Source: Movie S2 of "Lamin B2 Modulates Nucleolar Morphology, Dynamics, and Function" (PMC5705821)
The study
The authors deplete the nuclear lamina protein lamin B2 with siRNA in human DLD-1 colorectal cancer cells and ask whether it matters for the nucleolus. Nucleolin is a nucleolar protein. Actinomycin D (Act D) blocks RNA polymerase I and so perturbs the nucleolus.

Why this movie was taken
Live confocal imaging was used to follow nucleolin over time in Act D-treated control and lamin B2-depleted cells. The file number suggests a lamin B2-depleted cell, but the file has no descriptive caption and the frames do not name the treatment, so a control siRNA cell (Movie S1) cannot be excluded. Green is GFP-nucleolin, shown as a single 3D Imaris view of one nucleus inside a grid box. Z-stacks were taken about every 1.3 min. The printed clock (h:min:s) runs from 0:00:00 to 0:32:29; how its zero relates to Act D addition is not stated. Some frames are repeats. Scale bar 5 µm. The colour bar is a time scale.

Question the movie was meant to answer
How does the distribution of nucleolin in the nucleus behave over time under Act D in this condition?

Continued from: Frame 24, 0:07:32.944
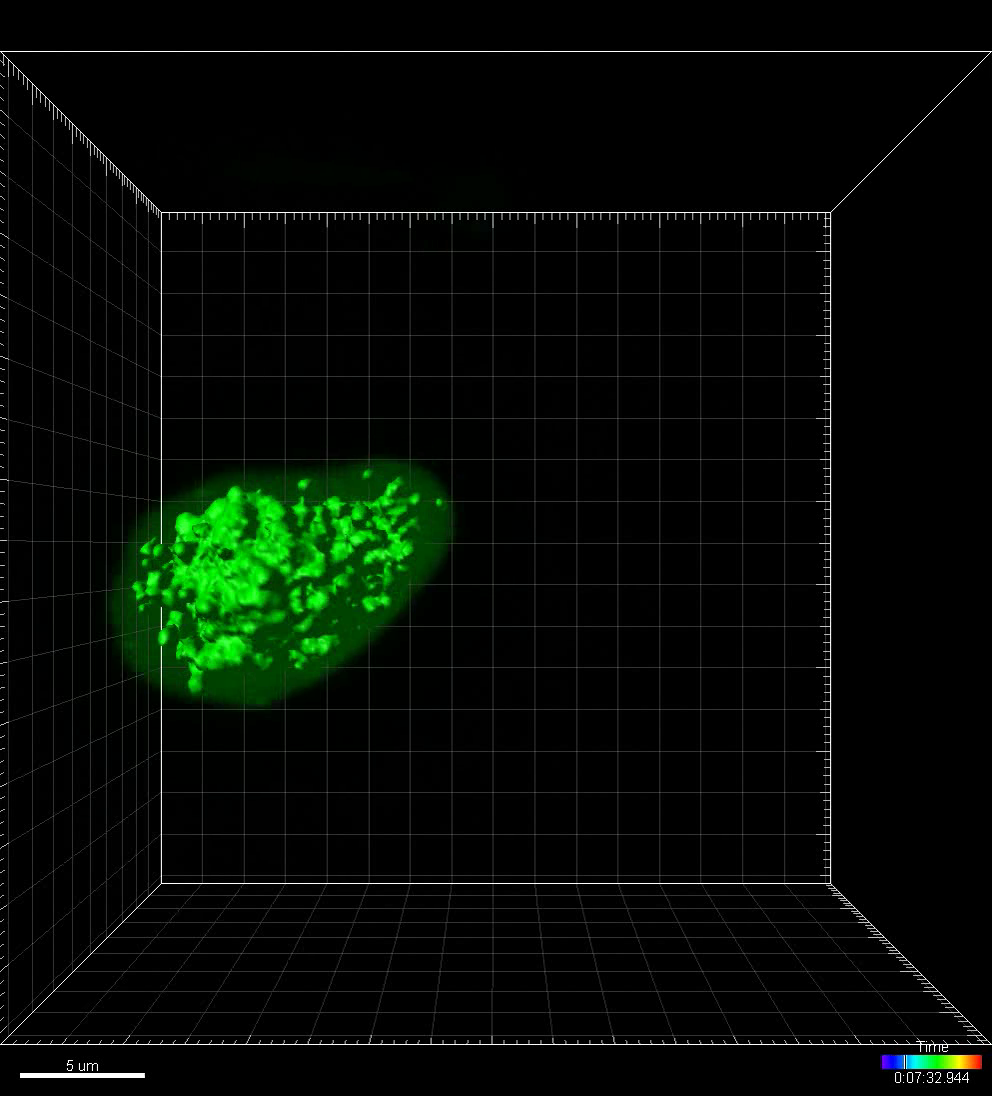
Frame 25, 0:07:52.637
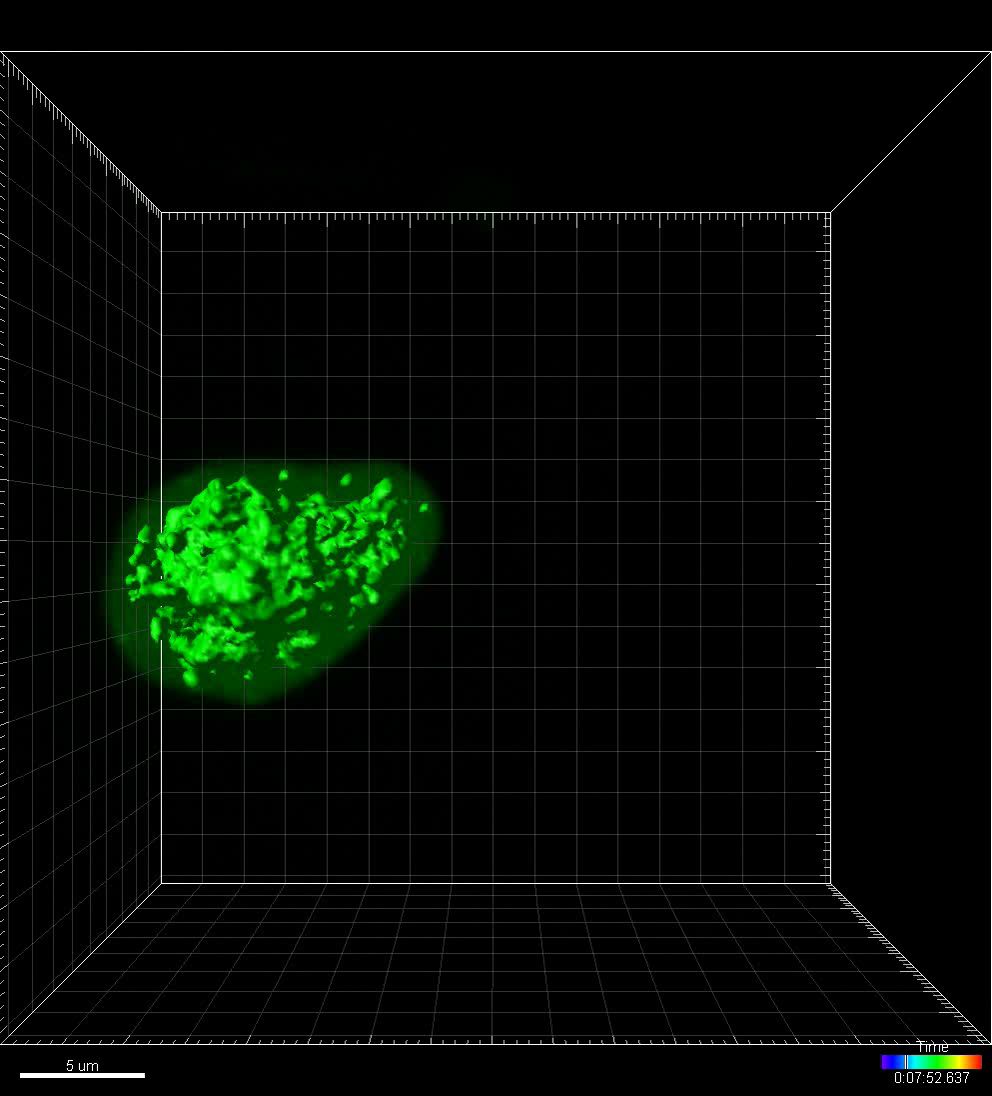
The nucleus changes shape here as well as drifting, and its chromatin carries nucleolin's bodies along. The isolated dots near the upper margin move about 0.9 µm, but the tip below the lower clump moves only about 0.2 µm. Rigid in-plane rotation alone does not fit: the bodies at the two ends shift in one rotational sense, the upper and lower ones in the other. Because the upper margin also flattens, the nucleus is probably deforming or tilting in depth, perhaps under cytoskeletal forces; earlier turns may have included some of this.

Locally, nucleolin again changes both ways. The large mass keeps its pit but becomes more continuous on the side facing the looser cluster, whose pieces form a finer, more connected mesh. The lower clump grows ragged and its tip detaches. Tilt or threshold changes could contribute to both. The nucleoplasmic pool does not clearly brighten, so neither compaction nor bulk release is evident in this sixth distinct state.

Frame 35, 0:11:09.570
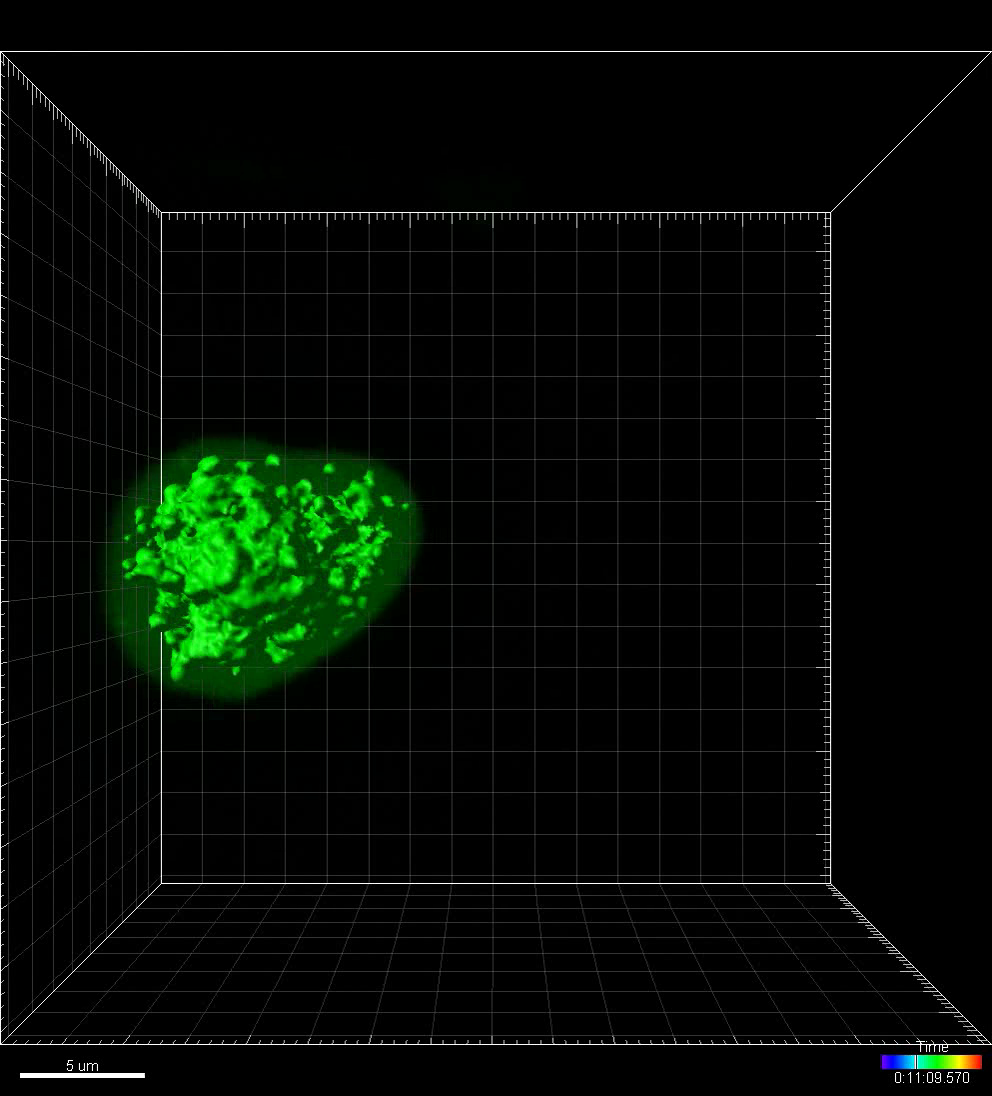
The nucleus becomes rounder as it drifts, strengthening the earlier inference of deformation or tilt. Its long axis shortens by roughly 0.8 µm while its width grows by about as much, progressively across two new states, one present by 9:31 and another by 11:09. The isolated dots near the upper margin shift by up to about 0.8 µm and separate slightly from the lower clump's tip, so chromatin probably stretches across the nucleus and carries the bodies with it. Changing cytoskeletal forces or a tilt in depth could produce this; the projection alone cannot separate them.

Nucleolin remodels less consistently. By 9:31 the large mass merges more broadly with pieces toward the looser cluster, but by 11:09 gaps have reopened there. Meanwhile the lower clump thickens and its detached tip rejoins, possibly by local coalescence or nucleolin gain, though viewing angle or threshold could contribute. Reversible joining argues against steady fragmentation, and the nucleoplasmic pool still does not clearly brighten.

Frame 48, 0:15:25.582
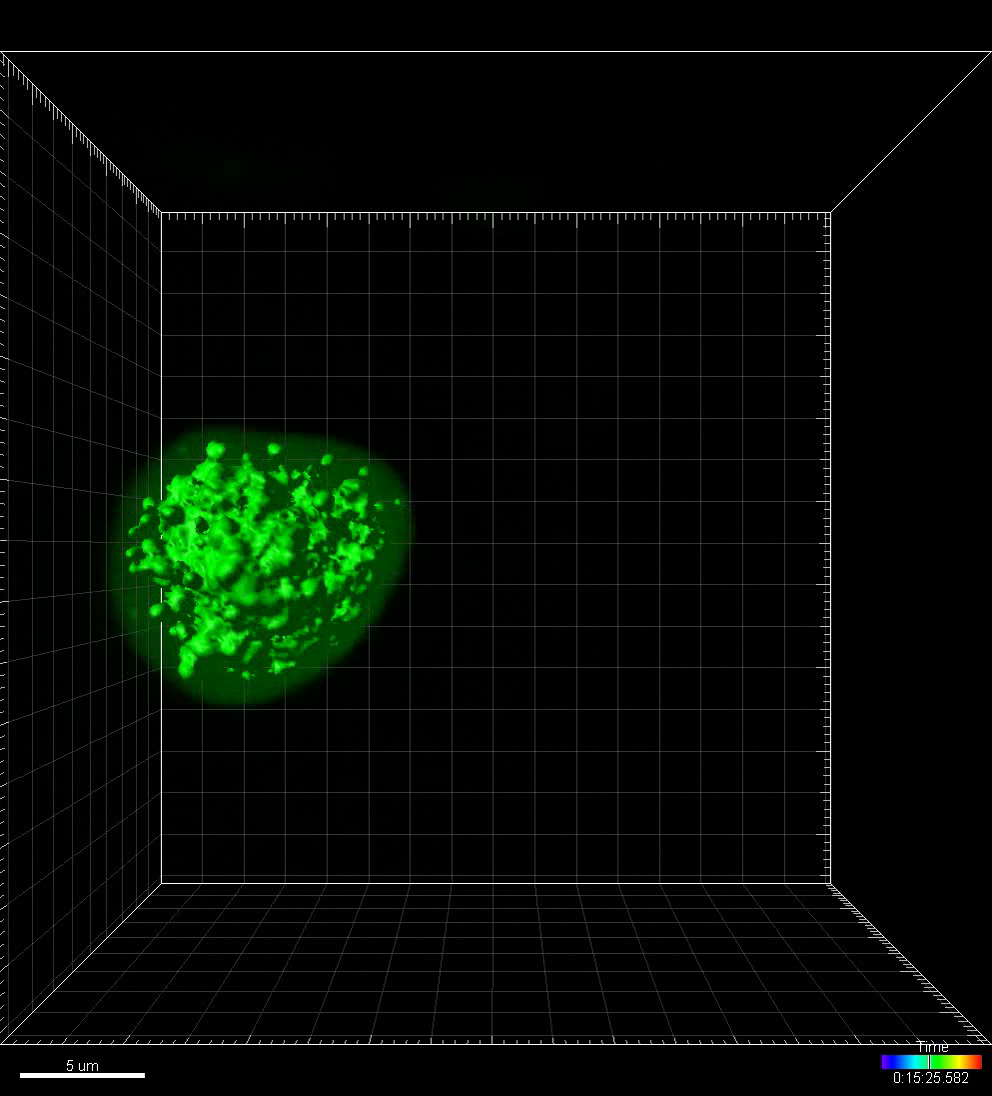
The nucleus goes on becoming rounder, and its chromatin carries nucleolin's bodies with it. The long axis shortens by about another 0.7 µm while the width grows by roughly 0.5 µm, over two new states (one by 12:28, the other by 14:06). Dots at the two ends move inward by about 0.3 µm and those near the upper margin move outward by about 0.4 µm, so the interior deforms with the envelope. Continued rounding could reflect changing cytoskeletal load; a tilt in depth is still possible.

Nucleolin becomes more finely divided in places. The thick lower clump turns thinner and ragged, so its earlier growth did not last, and the large mass opens new pits while small pieces bridge toward the looser cluster. Several pieces, including one at the upper margin, look more bead-like, as small liquid-like droplets might, but short rods appear near the lower margin too. Threshold effects could contribute to both. There is still no whole-nucleolus compaction, and the nucleoplasmic pool does not clearly brighten, so bulk release remains unsupported.

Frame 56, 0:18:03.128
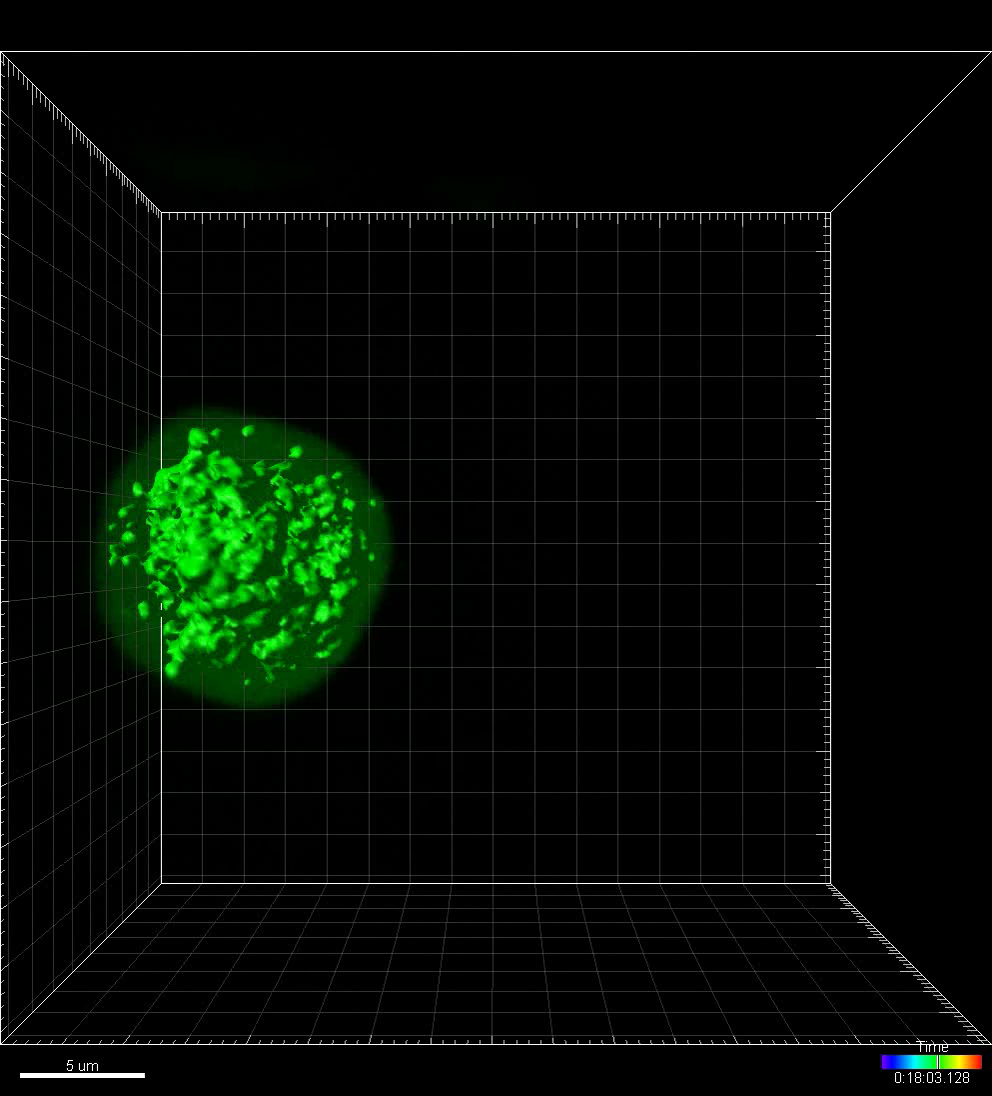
The nucleus continues to round up while drifting, and its chromatin carries nucleolin's bodies with it. The envelope, clearly elongated at the start, is now about 12 µm across both ways. Its projected area has also grown, by about 5% in this interval and 12% since the start, so the nucleus is not simply redistributing a fixed outline: it may be flattening, tilting or swelling, or moving nearer the viewpoint. Over two new states (by 15:45 and by 17:04), the isolated upper dots move about 1.2 µm, the lower clump's tip only about 0.6 µm, and a dot at the lower margin slightly the opposite way. With the drift removed, the interior stretches roughly across the original long axis rather than turning rigidly. That fits a changing cytoskeletal load, although tilt in depth remains possible.

Nucleolin's fine beading does not persist: many of the rounded pieces become angular or ragged, weakening the hint of droplet-like rounding. By 15:45 the outer satellites join the large mass; by 17:04 they are separate again, while a gap widens between that mass and the looser cluster, whose pieces thicken. Local exchange or thresholding could produce this. The nucleoplasmic pool does not clearly brighten, so neither compaction nor bulk release is supported.

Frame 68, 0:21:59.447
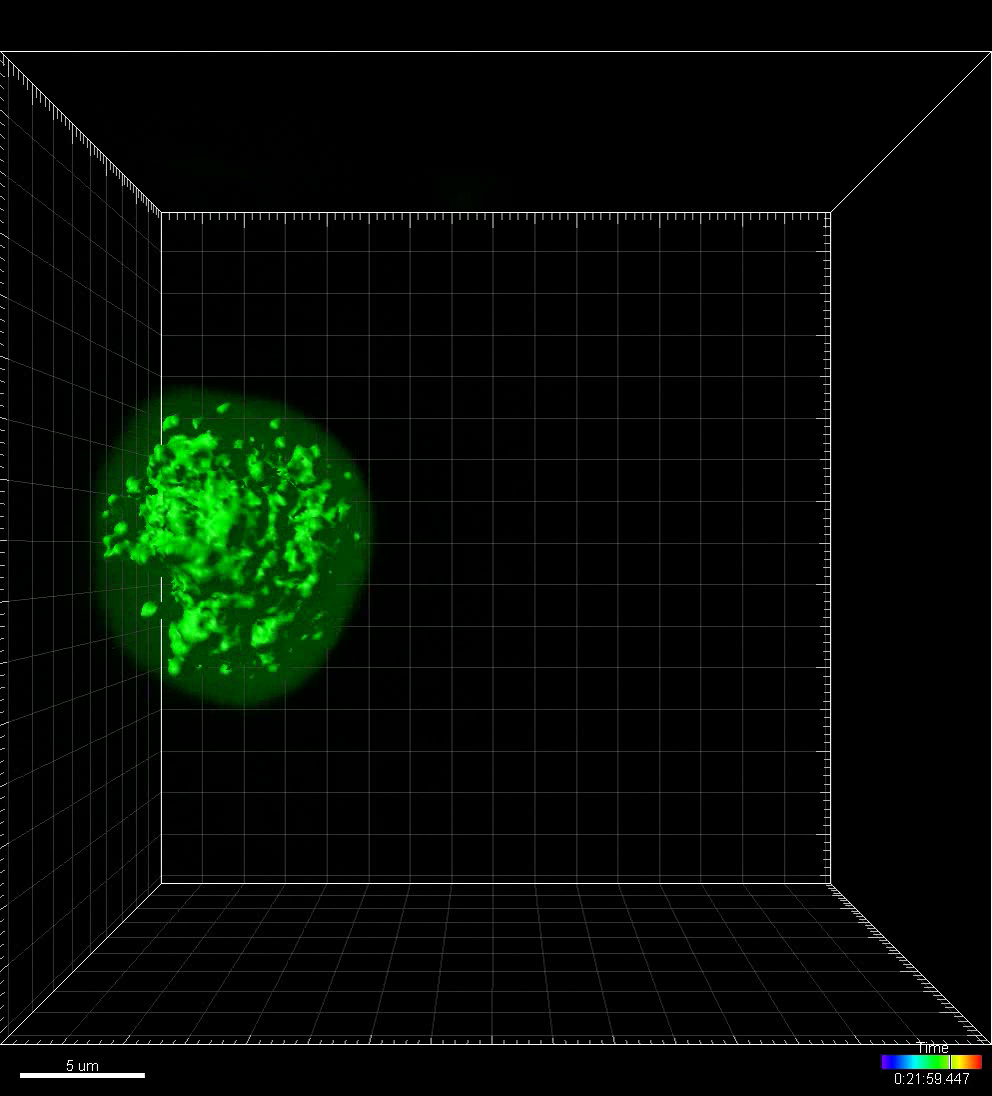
The nucleus does not stop at round: it keeps shortening along its original long axis and lengthening across it, and is now about 11 by 13 µm. The earlier "rounding up" is therefore better described as sustained one-directional deformation or tilt than as relaxation toward a sphere. Isolated dots near the upper margin move about 1.4 µm, while the lower clump's tip and the dot beside it barely move, so the chromatin carrying them is displaced unevenly. Uneven cytoskeletal load could do this; softening from lamin B2 loss is only a guess without a control.

Nucleolin passes through three new states. By 18:42 thin bridges link the large mass to its outer satellites; by 20:40 these form a joined clump while the mass becomes perforated; by 21:59 its core is more continuous again and the lower clump is thicker. Reversible local exchange, or viewing angle and thresholding, could explain this. With no clear nucleoplasmic brightening, neither sustained compaction nor bulk release is supported.

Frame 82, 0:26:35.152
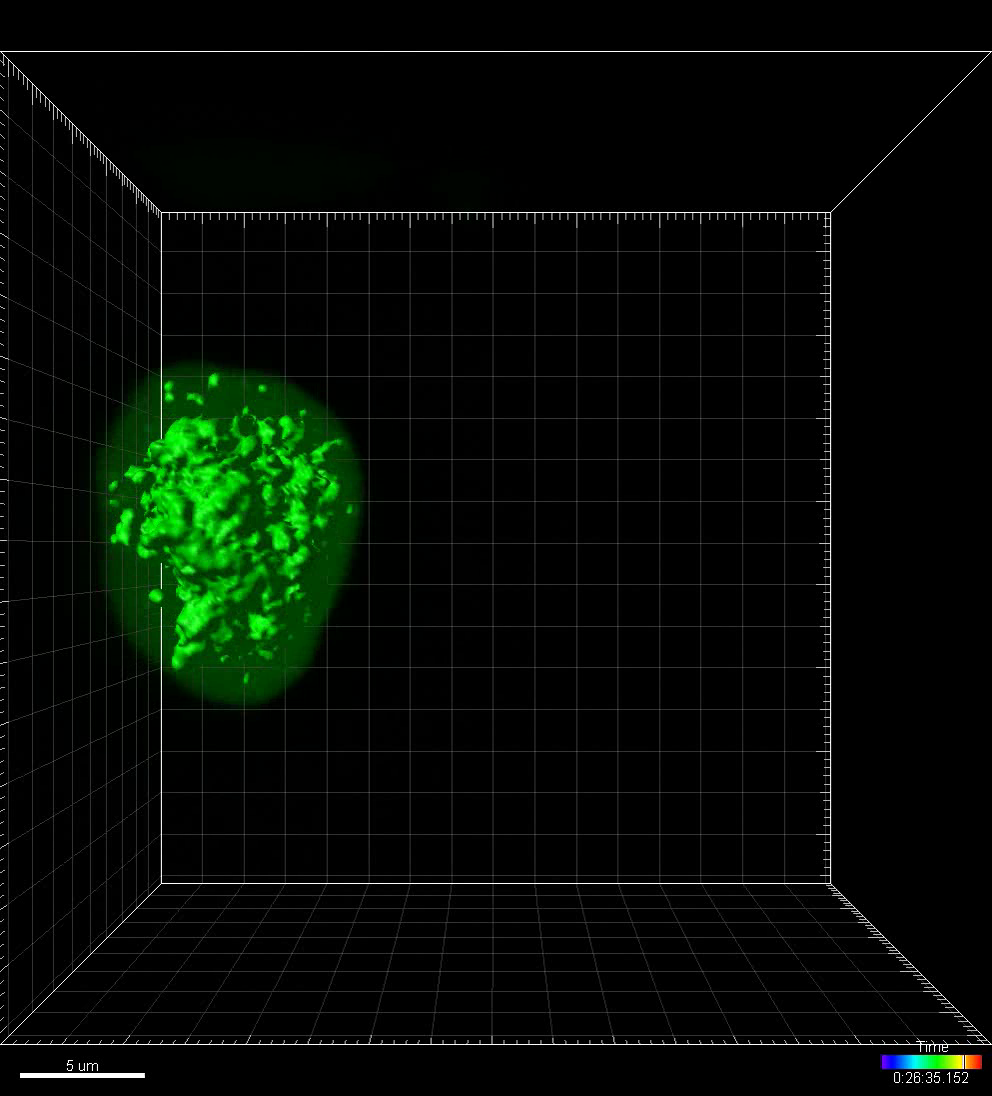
The nucleus keeps elongating across its original long axis, now less symmetrically. It reaches about 10.5 by 14 µm, with its upper margin advancing about 1 µm while the lower margin stays put. The lower end tapers as one flank flattens. A stationary pole and flattened flank suggest uneven external force, perhaps from the cytoskeleton or a neighbouring cell, but tilt could still contribute. The upper isolated dots move about 1.2–1.5 µm, the top of the large mass only about 0.6 µm and the lower clump's tip about 0.3 µm, so the interior probably stretches in a graded way with the envelope.

Nucleolin still remodels reversibly through at least three new states. Its outer satellites link into an arc by 23:38, separate by 24:57 and form a chunkier group by 26:35. A deep groove in the large mass at 24:57 is partly closed by 26:35, and the lower clump thickens. Local exchange or changed projection could explain this; without clear nucleoplasmic brightening, bulk release remains unsupported.

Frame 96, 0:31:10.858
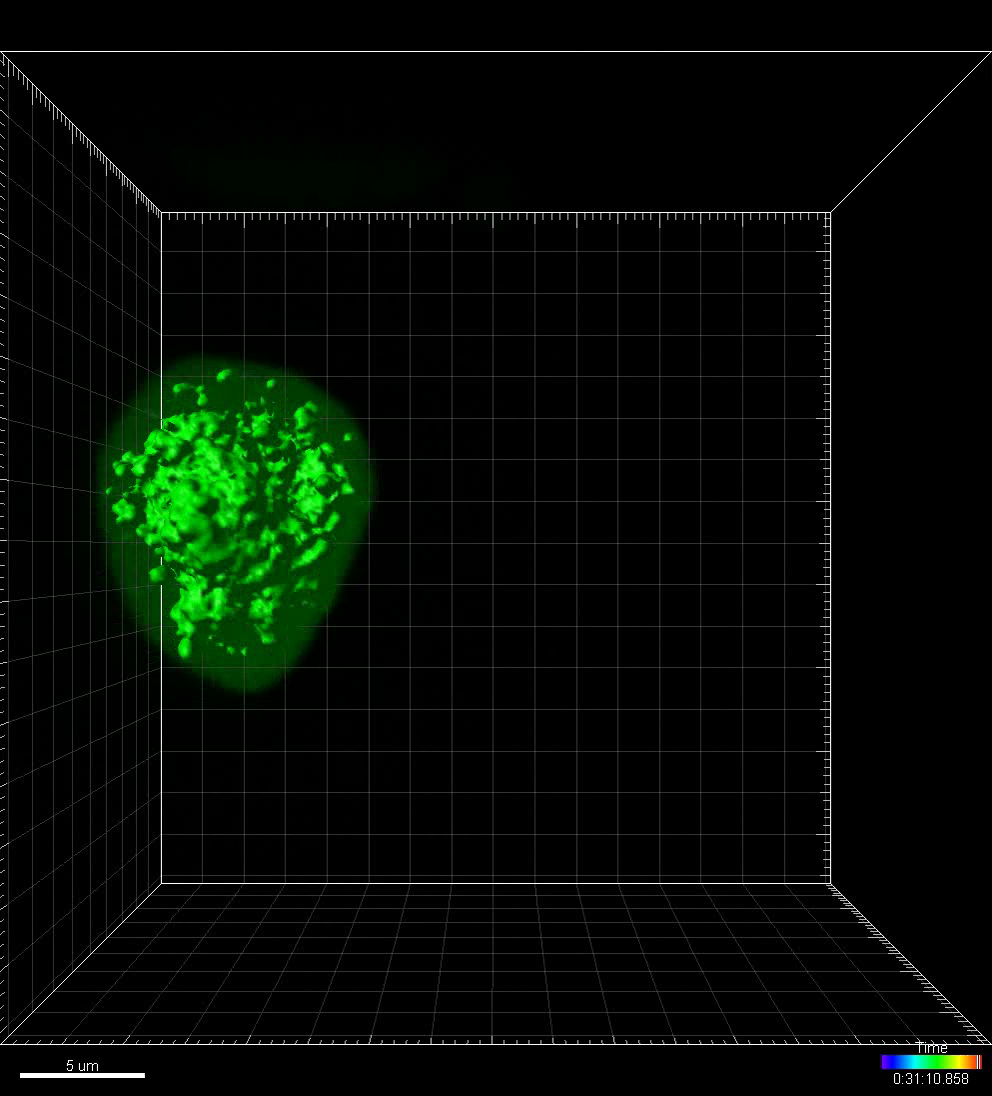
The nucleus stops elongating and partly reverses, so the sustained one-directional deformation described at 21:59 no longer holds. It shortens to about 13.5 µm and widens to about 11 µm, mostly after 29:32. The displacement gradient also flips: the tapering lower pole retracts about 0.5 µm, the lower clump's tip moves 0.5–0.6 µm and the neighbouring dot about 0.85 µm, but the upper dots only about 0.4 µm. The chromatin carrying them is therefore probably compressed along this axis, as if an uneven external load had shifted, though tilt in depth remains possible.

Nucleolin passes through three new states. The gap beside the looser cluster is wide at 28:13, partly bridged by oblique strips at 29:32, and still open beside a denser cluster core at 31:10. At 31:10 the core of the large mass is less elongated, finely pitted and set apart from the lower clump by a wider gap, while satellites remain joined along its outer side. This is not clear compaction: the core covers about as much area as before, and it loses length as the nucleus shortens the same way, so passive squeezing or projection could explain it. Many fragments persist without clear nucleoplasmic brightening, so bulk release remains unsupported.

